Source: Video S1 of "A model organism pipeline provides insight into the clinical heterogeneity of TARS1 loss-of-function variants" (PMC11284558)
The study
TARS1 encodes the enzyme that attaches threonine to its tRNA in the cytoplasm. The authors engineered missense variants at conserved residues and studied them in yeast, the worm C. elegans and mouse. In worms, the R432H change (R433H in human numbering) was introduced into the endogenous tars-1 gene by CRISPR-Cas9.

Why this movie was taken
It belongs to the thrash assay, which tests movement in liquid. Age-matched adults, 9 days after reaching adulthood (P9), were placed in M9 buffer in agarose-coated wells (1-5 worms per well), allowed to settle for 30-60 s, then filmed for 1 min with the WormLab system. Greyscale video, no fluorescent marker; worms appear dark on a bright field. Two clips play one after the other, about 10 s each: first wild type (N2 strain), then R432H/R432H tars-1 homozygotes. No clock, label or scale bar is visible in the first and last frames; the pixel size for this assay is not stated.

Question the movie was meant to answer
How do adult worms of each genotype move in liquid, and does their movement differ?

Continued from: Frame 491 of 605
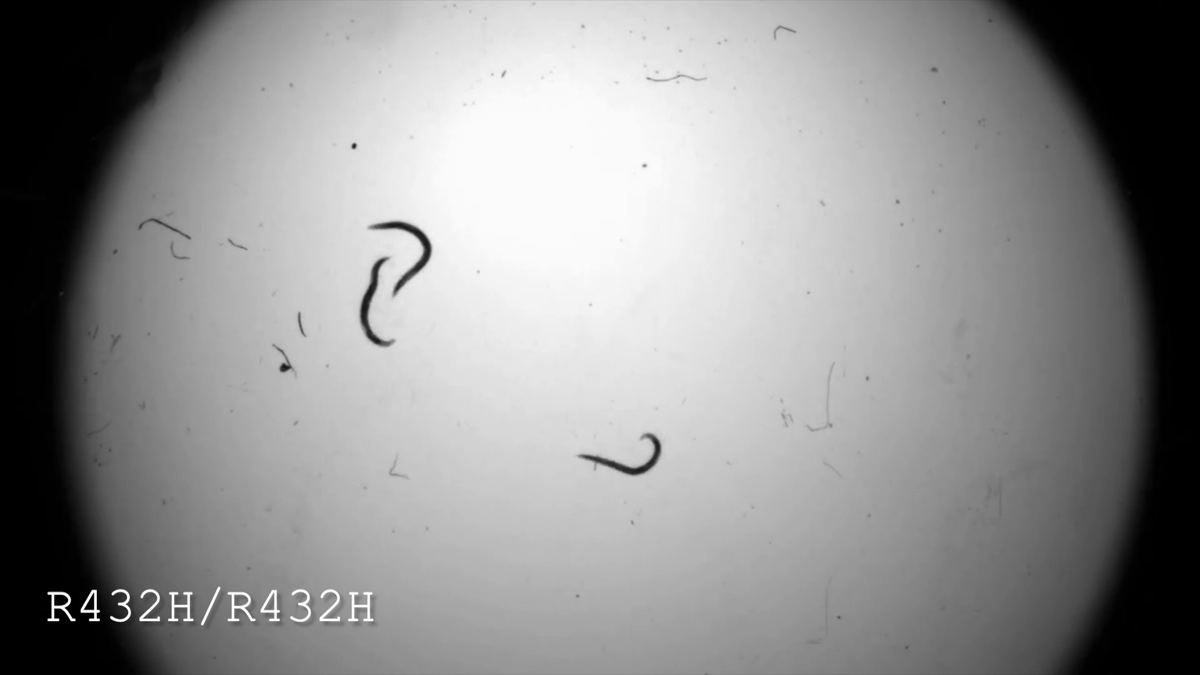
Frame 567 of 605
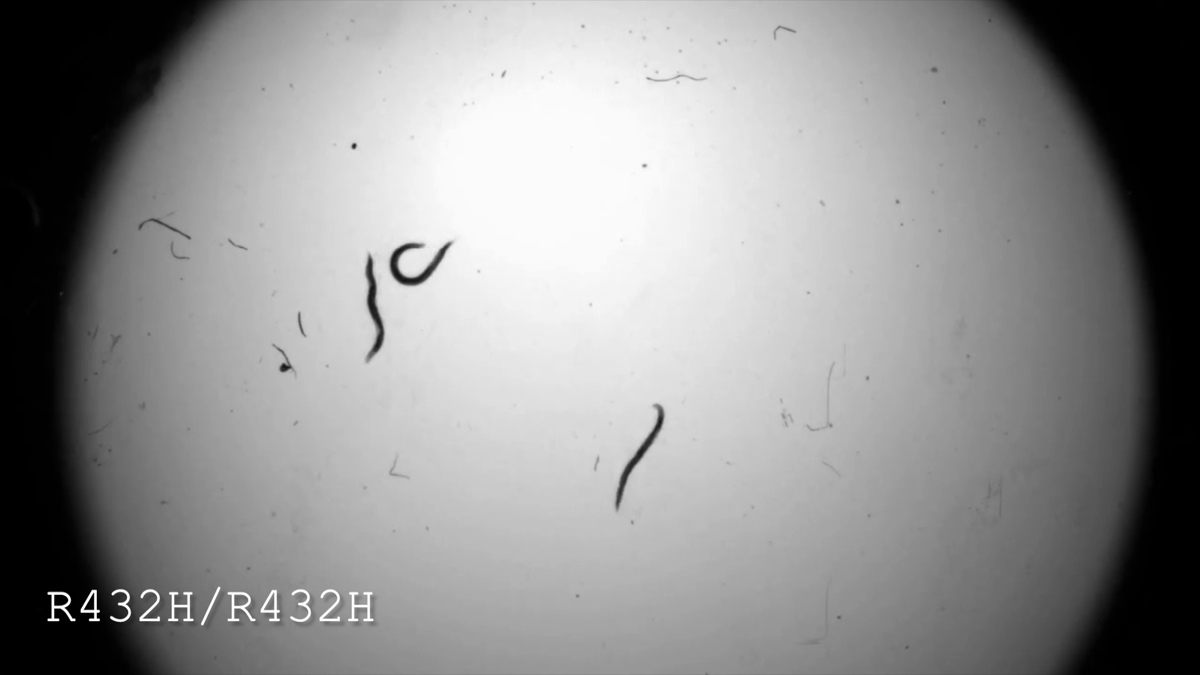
The R432H homozygotes still relax and switch sides, but two now coil deeply and linger there, so strokes are irregular as well as slow. In the uppermost worm, a new bend starts at the lower, probable tail end and spreads until the body forms a closed ring at about frames 547-557; that same end then springs free first. Its earlier half-cycles took about 45 frames, but the bend that took over the body near frame 505 is still held about 60 frames later. The body stays nearly closed for about 28 frames, roughly twice as long as the longest wild-type loop.

The lowest worm tightens into a coil over nearly 40 frames, then unrolls within about 25. The coil spreads from the probable head and the bend exits at the tail. The head curves only slightly the other way before hooking again, supporting one-sided bias. Prompt uncoiling argues against muscle that simply cannot relax; prolonged drive or a turning behaviour is more likely.

The left-hand worm slowly reverses its lower half into shallow waves that again enter from the head end, and loses its upper hook, though close contact with its neighbour may have interfered.

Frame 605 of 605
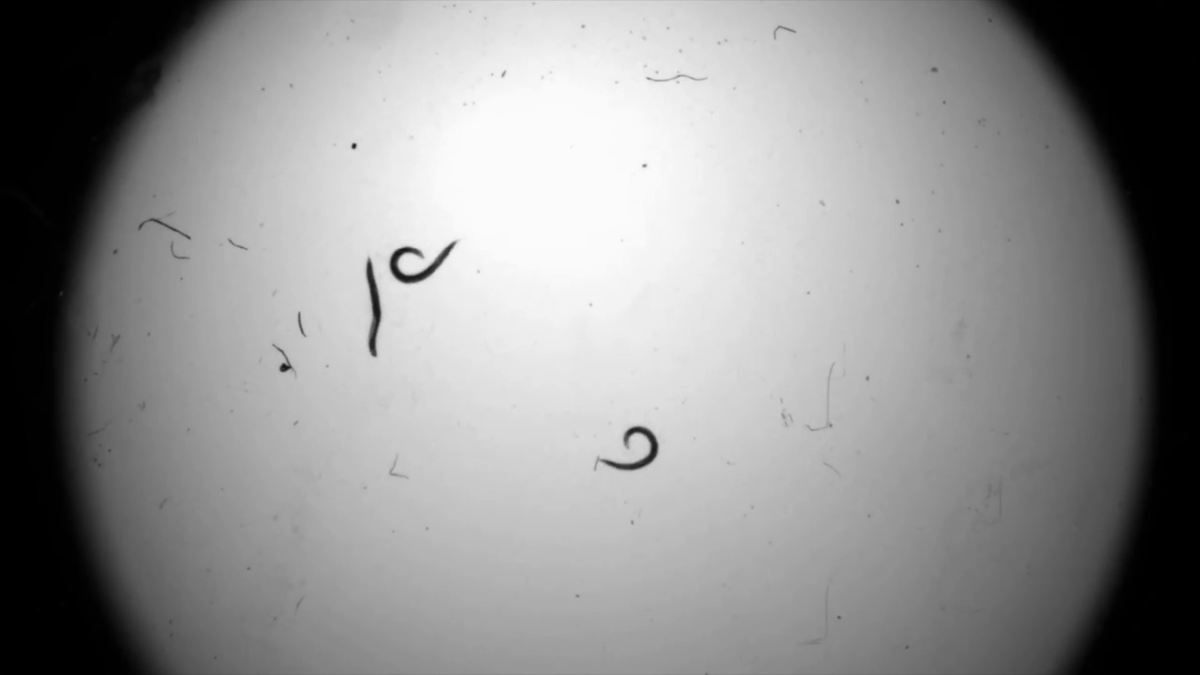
The R432H homozygotes end their clip with slow, irregular movement and incomplete switching between sides. The lowest worm recoils toward the same side: its hook deepens steadily from the probable head end toward the tail over 38 frames (about 1.3 s at real-time playback), to nearly the same total bend as its previous coil. Repetition without a deep opposite bend strengthens the case for one-sided bias, through uneven motor drive or repeated turning.

The uppermost worm swings its free end, probably the tail, outward until about frame 580-586, then back, while its other end stays hooked and tightens. The release that began at the tail therefore stalls and is undone, another aborted wave, with no full reversal in an interval long enough for about four wild-type reversals. The left-hand worm flattens its shallow waves and changes little after frame 580, perhaps pausing, weakly driven or hindered by its neighbour.

Deep coiling shows that muscle can still shorten strongly, so slow rhythm or switching is the clearer defect. Impaired threonine charging probably causes it by limiting neuronal or muscle protein synthesis, but this movie cannot identify the tissue, and three mutants cannot establish the effect's size.

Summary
*C. elegans* swims by alternating contraction of body-wall muscle on its two sides. Cholinergic motor neurons excite one side while GABAergic neurons inhibit the other, and the bend passes along the body. Times below assume real-time playback at about 30 frames per second.

From 0 to 10 s (frames 1-303), nine-day-old wild-type adults thrashed without a clear pause. Three changed sides every 8-10 frames (about 0.3 s), or 1.5-1.8 cycles per second; the fourth was slower because it sometimes held deep bends or loops for up to about 0.5 s. Bends ran backward from the leading end, and the worms advanced roughly 0.8-1.9 body lengths.

From 10 to 20 s (frames 305-605), R432H homozygotes still made travelling bends, but slowly and irregularly. One abandoned a head-led bend, then ran waves from its probable tail at about one-third of a cycle per second, closed into a ring (18 s) and stalled. Another let a bend in from its head end, held it at mid-body and backed it out of the same end. A third began near 0.75 cycles per second, slowed, and coiled repeatedly toward one side. None moved more than about a third of a body length. Limited threonine charging probably impairs neurons or muscle by slowing protein synthesis, but the movie does not show translation.

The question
Wild-type worms swim forward with fast, alternating bends, whereas R432H/R432H worms bend slowly, switch sides incompletely and stay nearly in place. The movie shows the difference in kind clearly but answers the question only partly, because it shows four wild-type and three mutant worms for about 10 s each. Frames 1-303 show the wild-type baseline. Frames 305-605 show the mutants: changes of wave direction near frames 340, 430 and 585, slow reversals throughout 373-505, and prolonged coiling at 491-605. Even the fastest mutant, early in its clip, stayed below half the pace of the three steadily swimming wild-type worms. Population thrash rates, variability and the affected tissue need more worms and the full recordings.

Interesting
1. Mutants bend more deeply than steadily swimming wild-type worms, yet reverse several times more slowly, so switching or rhythm may fail before muscle shortening does. Worms lacking GABA transmission also swim slowly (PMC7986531), which makes inhibition one candidate. Normal ageing also slows swimming while keeping its waveform (PMC2877737), so early ageing is another. I am fairly sure of the pattern, less of its cause. Expressing wild-type tars-1 only in neurons, only in GABAergic neurons or only in muscle, with calcium imaging, would test this.

2. The lowest mutant hooks and coils toward the same side throughout, and its opposite bends shrink after the first stroke. This could reflect uneven dorsal-ventral drive, weak inhibition or repeated turning. Confidence is low on cause, from one worm. Higher magnification to identify the vulva, longer filming, and aldicarb and levamisole assays would help.

3. Two of three mutants change wave direction or abandon bends partway, and one swims tail-led for about 5 s, which none of the wild-type worms here does; tail-led waves are normally rare (PMC4102393). Coupling between segments survives, but the choice of direction may be unstable, which with slow strokes would waste thrust. I am fairly sure of the wave directions, less sure of head and tail, judged only by the paler end. Curvature maps with a head marker, repeated from day 1 to day 9, would show whether this is consistent and progressive.

